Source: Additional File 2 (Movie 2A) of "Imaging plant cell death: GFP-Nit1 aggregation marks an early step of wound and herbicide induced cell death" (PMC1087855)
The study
The authors film GFP-tagged markers in living Arabidopsis seedlings to follow how plant cells respond to mechanical wounding and to herbicides.

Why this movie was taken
To follow cells directly next to a wound. Cotyledons of agarose-embedded seedlings (line N1P2E) were cut with a razor blade. N1P2E expresses GFP fused to the enzyme nitrilase 1 (GFP-Nit1) from the Nit1 upstream sequence; in unwounded cells the marker is diffuse in cytoplasm and nucleoplasm. Single panel, greyscale; the signal is taken to be GFP. Each frame is a brightest-point projection of a confocal Z-series of a region abutting the wound, collected every 60 s; 60 frames. Imaging generally began about 45–60 s after wounding, to allow alignment. No clock or scale bar is printed.

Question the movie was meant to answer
What happens over time to the GFP-Nit1 distribution and to the shape of cells beside a wound?

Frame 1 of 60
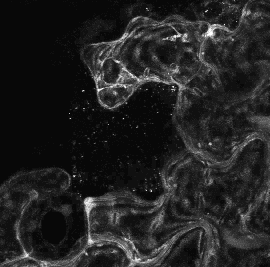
This is the epidermis of an Arabidopsis cotyledon, a sheet of interlocking pavement cells, each largely filled by a vacuole that squeezes the cytoplasm into a thin layer under the wall and into strands crossing the interior. Turgor presses each protoplast against its wall and is normally opposed by equally pressurised neighbours. GFP-Nit1, a fusion to a soluble enzyme, therefore outlines living cytoplasm. The cut damages some cells and exposes survivors to leaked contents and abrupt mechanical and osmotic change; the experiment asks whether these cells redistribute the marker, change shape, or both.

About a minute after cutting, the epidermis already shows two states. Three cells facing the wound keep GFP-Nit1 mostly diffuse in streaky cortical layers and strands: one projecting above the dark area, a middle cell bowing smoothly into it, and a large lobed cell below. The dark area is not empty. Dozens of compact granules are scattered across it, right up to the neighbours' walls, with little diffuse signal between them. It is probably one or more injured pavement cells whose GFP-Nit1 gathered into granules before imaging began; in wounded roots of the same study the marker turns from diffuse to granular within minutes. Autofluorescent debris is not excluded. A few bright patches in the projecting cell could be early clustering or cytoplasm stacked in projection.

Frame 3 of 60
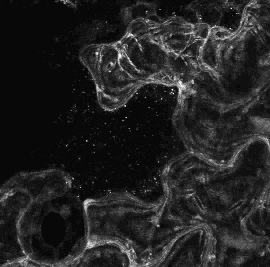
Over these two minutes the cells beside the wound keep their shape but rapidly reorganise their cytoplasm. In the projecting cell, the strands enclosing a pocket of vacuole near its tip break up. A minute later GFP-Nit1 shows scattered round bodies and small rings, and by now long strands cross the cell's middle, with a finer mesh toward its inner end. Such turnover requires an intact vacuolar membrane and active transport, in other plant cells driven by myosin along actin, so this cell is evidently alive. Whether wounding has sped up the streaming cannot be judged without an uncut comparison.

The earlier bright patches change at once, and a new one sits at the wound-facing corner where this cell meets the middle cell. That favours moving, locally thick cytoplasm over stable clustering, and the short-lived round bodies may be cytoplasmic swellings. The granules in the dark area behave in the opposite way: they stay compact and most barely move, so that area has no visible streaming. The two sides of this border therefore differ in whether cytoplasm still flows. The wound-facing outlines barely shift, giving no sign yet of bulging or collapse.

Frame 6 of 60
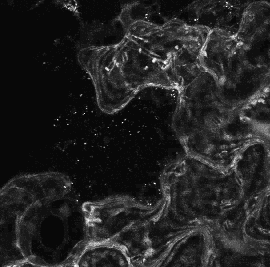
GFP-Nit1 is becoming unevenly distributed inside cells beside the wound while their outlines hold. In the projecting cell, a long strand that spanned the vacuole is gone within a minute or so. Short bright rods appear next, and the latest frame shows several compact dots and rods, some strung along the remaining filaments and brighter than most of the cortical cytoplasm. Lumps also form along a previously smooth cytoplasmic band further into the tissue, so the change is not confined to one exposed cell.

The marker may be starting to cluster, which reopens a possibility I had judged less likely. Alternatively, breaking strands could bead into thick cytoplasmic droplets, or the projection could stack folds. Clusters should persist and stay compact as they move, whereas droplets should spread back into the cytoplasm; one-minute sampling cannot yet follow individual bodies. The continuing strand remodelling suggests active cytoplasm, and the steady wound-facing edges show no collapse so far.

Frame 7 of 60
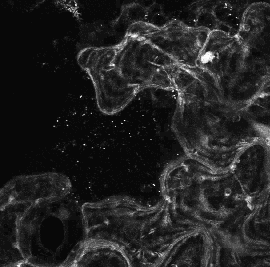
Most of the small bodies in the projecting cell do not last. Within a minute the dots and rods are largely gone, and a thick, continuous strand now crosses the vacuole to the cell's inner boundary. The lumpy band deeper in the tissue has also smoothed. By the persistence test, this favours transient swellings of streaming cytoplasm for most of them, though a few short rods and a dot remain and clusters could have been carried elsewhere.

A different kind of body has appeared just across the inner boundary of the projecting cell: a large, compact, irregular mass far brighter than any surrounding cytoplasm, where there was only a small bright bump a minute ago. It may be concentrated GFP-Nit1, assembled there or brought in by streaming. A nucleus is possible, since the marker enters nucleoplasm, but the ragged outline and intensity fit that less well. Dense cytoplasm stacked in projection also remains possible; its persistence will be informative. Wound-facing outlines stay essentially unchanged.

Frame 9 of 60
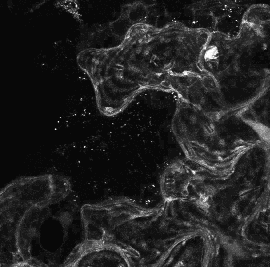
The cells beside the wound keep remodelling their cytoplasm while one bright body persists. In the projecting cell, the diagonal strand thins and then disappears. A second strand spans the lower lobe for a minute and is also gone, leaving a lumpy, bright segment of cytoplasm toward the inner end. The short rods now often appear as parallel repeats, so many may be single moving bodies caught in successive Z-slices, as expected if transport continues.

The mass across the inner boundary passes the persistence test: over two minutes it stays near the same wall, changing from ragged to ring-like with a dark centre, then to compact and rounded with fine threads attached. That makes passing streaming cytoplasm less likely. I dismissed a nucleus too readily, since the dark centre could be a nucleolus. However, the mass far outshines the pale bodies, probably nuclei, beside the stomatal pore, so concentrated GFP-Nit1, perhaps around a nucleus, remains plausible. Wound-facing outlines hold.

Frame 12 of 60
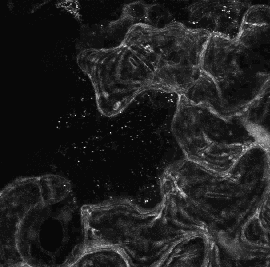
The cells beside the wound are still rebuilding their cytoplasmic network without building up lasting GFP-Nit1 clusters. The brilliant mass across the projecting cell's inner boundary vanishes within one minute, leaving only a small bright fragment farther into that cell, which is also lost. I gave its brief persistence too much weight: a transient pile-up of streaming cytoplasm now fits better than a stable aggregate or a nucleus, although departure from the imaged depth remains possible.

In the projecting cell, the lumpy segment near the inner end also disperses, and fine straight strands now cross the cell's middle. Near the wound below, a pocket once bounded by a strand opens as the strands rearrange into a fan, probably through actin-based transport and vacuolar movement. One small ringed body at the projecting cell's tip does last all three minutes, drifting slightly; it may be cytoplasm around an organelle or a folded vacuolar membrane. Wound-facing outlines hold.

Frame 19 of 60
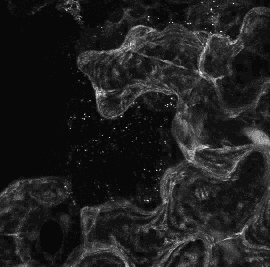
The granule-filled area beside the wound starts to draw inward while its living neighbours keep their outlines. Its granules, almost fixed in place until about frame 10, now edge away from the middle cell's wall, and around frame 17 its far end pulls in abruptly. The granules travel together, as contents of one shrinking protoplast would, rather than scattering like loose debris. In dying plant cells irreversible detachment of the protoplast from the wall follows membrane rupture (PMC8117276), so this is probably an injured cell losing volume, although no membrane marker is shown.

The survivors still shift their cytoplasm about. A faint haze of GFP-Nit1 along the middle cell's wound-facing wall thickens within the last minute into a broad, soft sheet, with a bright knot at the corner bordering the large cell and strands fanning inward. The smooth texture suggests pooled cytoplasm rather than clustered enzyme; it could be wound-directed or another passing wave. In the large cell, thick bars cross the neck, thin to strands and give way to cortical streaks. The projecting cell's ringed body disappears after two to three more minutes, and a long strand again spans its vacuole.

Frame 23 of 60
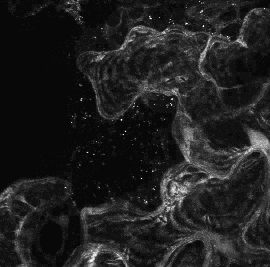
The granulated cell now begins to peel away from the projecting cell as well. The granules lining that cell's lower edge move off it together, while the living wall stays where it was, so the injured cell is retracting rather than being pushed.

Cytoplasm also piles up abruptly in the large cell's wound-facing lobe. A small curled body appears there early on and is gone a minute later, leaving parallel cortical streaks. Within the last minute, a bright, coarse mesh fills the lobe and continues into a band along the border with the middle cell. The mesh and its dark pockets suggest cytoplasm threaded between folds of vacuole, delivered by streaming, rather than compact clusters of GFP-Nit1. Whether the wound attracts it is uncertain, because earlier pile-ups dispersed quickly.

The middle cell's sheet along its wound-facing wall persists through all four minutes, although its corner knot disperses, which makes sustained pooling more likely than a passing wave. Elsewhere, strands still turn over: the projecting cell's long strand thickens into a bundle and is gone a minute later. The survivors' outlines hold, so in these frames only the granulated cell changes shape.

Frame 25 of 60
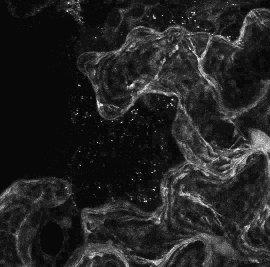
The large cell clears its wound-facing pile-up within a minute. GFP-Nit1's coarse mesh gives way to a forked strand running from the lobe across the vacuole toward the far side, and a minute later the strand is frayed and no longer visibly spans the cell. Layered cortical streaks remain along the wound-facing wall. This fits cytoplasm streaming out along probable actin-supported strands, and argues against fixed enzyme clusters.

In the middle cell, the sheet along the wound-facing wall loses its brightest part, though haze remains. A dense knot appears near the cell's inner end, then spreads into folded ridges, so cytoplasm may be moving away from the wound; thick folds stacked in projection could contribute. The projecting cell builds a new beaded strand across its vacuole and finer strands near its inner boundary.

The granulated cell keeps its granules compact as they continue inward from the walls of the projecting and middle cells, and those near the projecting cell's tip begin to gather apart from the rest. Such cohesive withdrawal, beside neighbours whose outlines hold, fits a dying protoplast contracting inside a wall that the living cells do not follow.

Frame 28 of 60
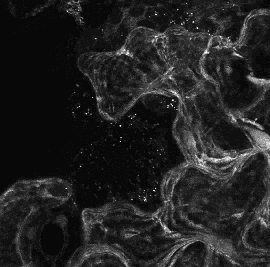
The granulated cell is coming apart from its surroundings. Its granules now lie within a rounded margin, a dark space opens under the projecting cell's concave edge, and the granules beside that cell's tip form a separate cluster. A contracting protoplast caught on its own lobes could divide in this way; several injured cells shrinking separately would look similar.

The survivors keep rerouting cytoplasm. In the middle cell, the single strand bordering the wound-side sheet thickens and splits within two minutes into several lengthwise strands, which curve into a bright band at its lower edge, probably streaming on bundled actin. The strands seem to run on toward the projecting cell, but a faint, straight line from the wound-facing corner to the inner boundary stays in place and is probably the wall between the two.

The projecting cell loses its beaded strand within a minute; another briefly reaches the inner boundary, then goes. The large cell's frayed strand fades to fragments. By contrast, a smooth, evenly bright wedge of GFP-Nit1 inside the middle cell has kept its place since the first frame, as a nucleus might, because this marker also enters nucleoplasm. The survivors form no lasting compact clusters.

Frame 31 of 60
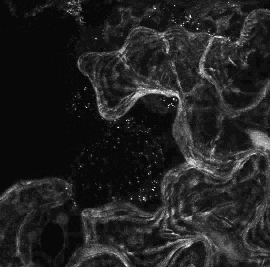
The granulated cell continues to contract: the dark space beneath the projecting cell's concave edge is now clear, and another widens beside the middle cell. A faint rounded body with its own granules stays lodged under the concave edge, perhaps a fragment or trapped lobe of the injured cell, although a deeper cell is possible.

The living cells keep reorganising cytoplasm minute by minute. In the middle cell, the lengthwise tracks first give way to a coarse, baggy mesh near its lower end. Within another minute GFP-Nit1 again follows parallel tracks curving along the lower edge; now a smooth strip lines the wound-facing wall and a thin new strand crosses the vacuole. Such rapid rebuilding fits actin-based streaming around a mobile vacuole, and the mesh's dispersal argues against stable clustering. The faint line to the inner boundary again keeps its position while strands around it change, as a wall should.

The projecting cell's cytoplasm thickens along its concave wall during the last two minutes, opposite the widening space. The timing could reflect a response to the neighbour's withdrawal or another temporary pile-up. The wedge of GFP-Nit1 persists, and the survivors' outlines hold.

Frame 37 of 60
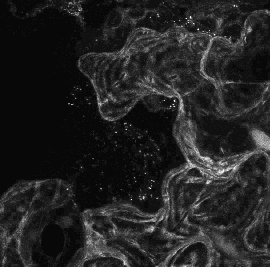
The granulated cell steadily draws away from its neighbours, so the dark rim beside the middle cell keeps widening while that cell's wall stays put. Its granules crowd together near the retreating margin and remain separate and compact. The cluster beside the projecting cell's tip is now clearly detached from the main body.

The living cells keep moving cytoplasm between the cortex and short-lived strands. In the projecting cell, the thick pool along the concave wall thins within two minutes. A strong strand then crosses the vacuole from the upper notch to the inner corner, but shifts and breaks up over the next two to three minutes, leaving a low fan of streaks. A curled body in the large cell's lobe lasts only about a minute. One cell further back, a fine, straight strand newly spans the vacuole, so remodelling is not limited to cells at the wound.

The middle cell loses its thin strand at once but keeps a fluctuating layer along its wound-facing wall, and cytoplasm also thickens along its lower border. Thickening on a side that meets a living neighbour argues against the wound being the only draw. Some nested lines following the outlines may be Z-step contours of curved cortex rather than actin-based tracks.

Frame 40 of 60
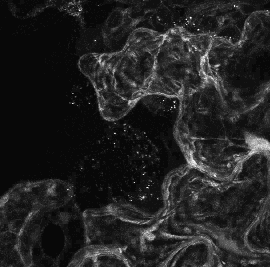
The middle cell now links its wound-side cytoplasm to the smooth wedge at its inner end. The layer along its wound-facing wall first thins around a vacuolar pocket, then a second, parallel band appears just inside it, from which a thin strand reaches the wedge. A minute later that band is gone, but a straight, branched strand remains. The wedge has stayed smooth throughout and now anchors strands, as nuclei commonly do in vacuolated plant cells, so a nucleus seems likelier than pooled cytoplasm. The band's loss shows that the wound-side layer fluctuates.

The cell behind loses its fine strand within a minute, first to a stub and then entirely. In the last minute the projecting cell builds a strand from its upper edge to its lower border and another across its lower lobe, probably by actin-supported vacuole remodelling. A brilliant rod in the middle cell lasts only one frame, so GFP-Nit1 clustering in the living cells remains unsupported. Their outlines hold, while the granulated cell continues its slow retreat from the middle cell with its granules intact.

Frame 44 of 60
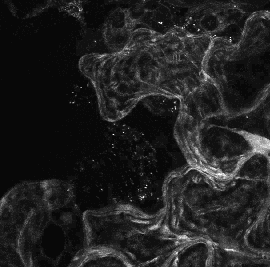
The middle cell is thickening its wound-side cytoplasm and enlarging its link to the smooth inner wedge. The layer along its wound-facing wall broadens over four minutes into a many-streaked band, and in the last two its inner edge curves around a clear vacuolar pocket. The lower border, which faces a living cell, is equally thick, so the pooling looks sustained but not confined to the wound side. The thin strand to the wedge fades, returns by the third minute, then gives way to a thicker, arched, tapering one. The wedge draws out into that strand, still evenly bright. That fits a nucleus in a cytoplasmic sheath being tugged by probable actin-based forces, but a cytoplasmic pool could also deform this way.

A bright, spiky knot on the border between the projecting cell and the cell behind lasts about three minutes, then disperses, so it too was mobile cytoplasm. The projecting cell's strong cross-strand weakens within a minute. In the large cell, the bright forked hub disperses at once, and a fan of strands forms and frays. These cells form no lasting GFP-Nit1 clusters and keep their outlines. The granulated cell alone keeps withdrawing, and its granules persist.

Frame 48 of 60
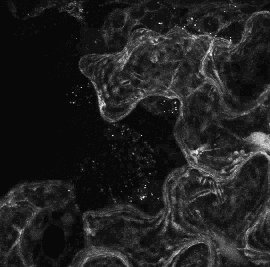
The middle cell now thins the cytoplasm along its wound-facing wall, while the smooth wedge at its inner end rounds up. The many-streaked layer lasts three more minutes, then shrinks within the last one to a narrow rim, a bright knot and a row of small beads on the inner side. The layer had stayed thicker than at the start for about half an hour, despite swings, so this looks like the easing of a prolonged thickening rather than another brief wave. The wedge loses its arched strand, retracts into an evenly bright, rounded body and keeps only fine threads. Rounding once the pull eases strengthens the nucleus reading, though the marker cannot prove it.

The large cell extends a long, straight strand across its vacuole for about two minutes, then loses it. A curved strand and comb-like repeats near the middle-cell border hold for three, so some structures there are nearly stationary; the repeats may be one structure sampled at several depths. The projecting cell's strong strands come and go faster. The survivors' outlines hold, and the new beads are too recent to call clusters. The granulated cell's margin continues inward, leaving a broad dark space beside the middle cell.

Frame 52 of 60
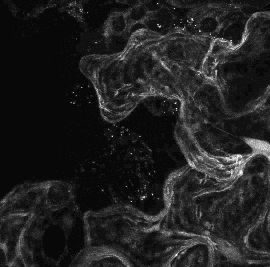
The middle cell rebuilds the wound-side layer it had just thinned, showing that the layer's thickness swings over minutes. Its bright knot and beads loosen within about two minutes, so the beads were not lasting GFP-Nit1 clusters. The layer then broadens, and by the latest frame thick, streaked cytoplasm sweeps along the wound-facing wall and lower border to a bright mass near the smooth wedge.

The wedge is tethered again: a fine thread becomes a pair of strong strands two minutes in, then thins as the wedge is drawn to a point. It stays evenly bright throughout, as expected of a nucleus pulled by cytoplasmic strands, probably actin-supported, though a deformable pool is not excluded.

In the large cell, the comb-like repeats persist three more minutes and briefly join a branching hub. Most then disappear within one minute, leaving a long curved strand from the middle-cell border, so even these slower structures are temporary. The survivors' outlines hold, indicating continued remodelling without collapse. The granulated cell still shrinks, but granules near its base and in the detached cluster hardly move, so the contraction is uneven.

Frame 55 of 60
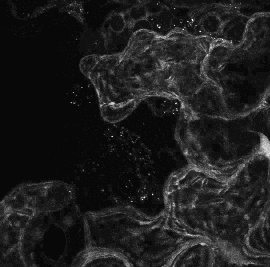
The middle cell is draining the thick cytoplasm it had built along its wound-facing wall and lower border. Most of the bright, streaked mass is lost within the first minute, leaving a mesh and then thin cortical layers around a wide, clear vacuole, so this build-up was brief. The smooth wedge loses its long tether and recedes toward the cell's inner end, its tip now drawn into a short hook. If it is a nucleus, it is moving away from the wound, probably because the pull of its strands has shifted; part of it now leaves the view.

In the same cell a bright strand forms within two minutes from the wound-facing corner to the border with the cell behind, then thins. It crosses open vacuole, well apart from the fixed, fainter diagonal line that marks the wall with the projecting cell, so it is another temporary cytoplasmic strand.

The projecting cell builds a branching network that lasts one to two minutes, then a strand closes off a vacuolar pocket in its lower lobe. The large cell loses its long curved strand at once. The survivors' outlines hold. In the granulated cell, the granules are now almost still, as its contraction slows.

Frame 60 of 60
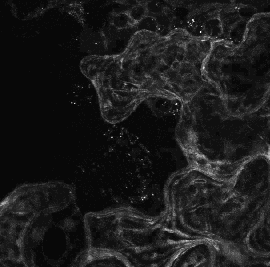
The middle cell again sends cytoplasm to its wound side. A haze of GFP-Nit1 condenses along the wound-facing wall, peaks by the third minute as a broad, mottled mass, then shrinks over the last two while the lower border thickens. The strand from its wound-facing corner fades within two minutes. The smooth wedge meanwhile withdraws almost out of view, so its nuclear identity stays unproven. The projecting cell loses its pocket-closing strand, and a longer one forms along its lower border.

After about an hour, these cells still hold their outlines and remodel their cytoplasm, suggesting intact membranes and turgor, without lasting clusters. The granulated cell has gone the other way. At the level of the middle cell, its contents have narrowed to about a third of their early width, leaving a dark space against neighbours they once touched. Its granules remain compact, fewer are visible and they now hardly move. GFP-Nit1 granules in wounded roots of the same study can dissolve again in cells that recover; these do not, which fits a cell that has died, although no marker of membrane integrity is present.

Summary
Cotyledon pavement cells hold their shape by turgor, with a thin cytoplasm surrounding a large vacuole. Beside this wound they follow two courses. In the surviving cells, soluble GFP-Nit1 traces continuous cortex and strands from frame 1 (about a minute after cutting) to frame 60 (59 minutes later), and these are rebuilt within minutes, probably by actin-based streaming around a mobile vacuole. The dark area between them holds one or more injured cells already full of compact GFP-Nit1 granules in frame 1. Their contents stay against the neighbours' walls until about 9 minutes, then contract: away from the middle cell from about 10 minutes, from the projecting cell from about 19 minutes, with a separate cluster splitting off by 27 minutes. Withdrawal then continues more evenly and slows toward the end.

In the survivors, bright rods at 5 minutes and a brilliant mass across the projecting cell's inner boundary at 6–8 minutes do not last. The middle cell's layer along its wound-facing wall thickens at 18 minutes, stays thicker with swings until about 46 minutes (brightest at 28), and refills briefly at 50 and 57. A smooth wedge in that cell, probably its nucleus, gains and loses tethers and nearly leaves view by the end.

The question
GFP-Nit1 is granular in the injured cell and stays granular for the hour. That cell changes shape: beside the middle cell its contents narrow to about a third of their early width while the living walls stay in place, so it detaches from its neighbours (frames 9, 19, 28, 44, 60). Contraction is uneven; granules near its base hardly move. In the surviving cells the marker stays in cytoplasmic layers and strands, without lasting clusters, and outlines hold; the projecting cell's tip looks slightly rounder after frame 1, perhaps from imaged depth.

The movie cannot show the granules forming, because they precede frame 1, nor prove death, because no membrane marker is present. Without an unwounded control, faster streaming cannot be claimed.

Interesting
1. Granulation and contraction are separated by at least nine minutes. Roots in the same study can granulate and later recover, so granules may mark a stress that only some cells survive, with contraction marking the loss. In heat-killed plant cells, shrinkage follows membrane rupture and is passive (PMC8117276). I am sure of the order here, unsure of the mechanism. Test with propidium iodide, a plasma-membrane marker and imaging begun before wounding.

2. The middle cell's wound-side layer is about 40% brighter from 17 to 46 minutes than before, but its lower border, facing a living cell, brightens too, and similar layers in the projecting and large cells do not. Wound-directed transport is therefore doubtful. Compare more cells, with actin reporters and latrunculin.

3. The wedge deforms with its strands and withdraws after frame 52. In the uncropped view it is a complete spindle-shaped body from the first frame, like nuclei labelled elsewhere in this study, so a nucleus repositioned by cytoskeletal pull is likely. Test with a histone–RFP marker and actin disruption.

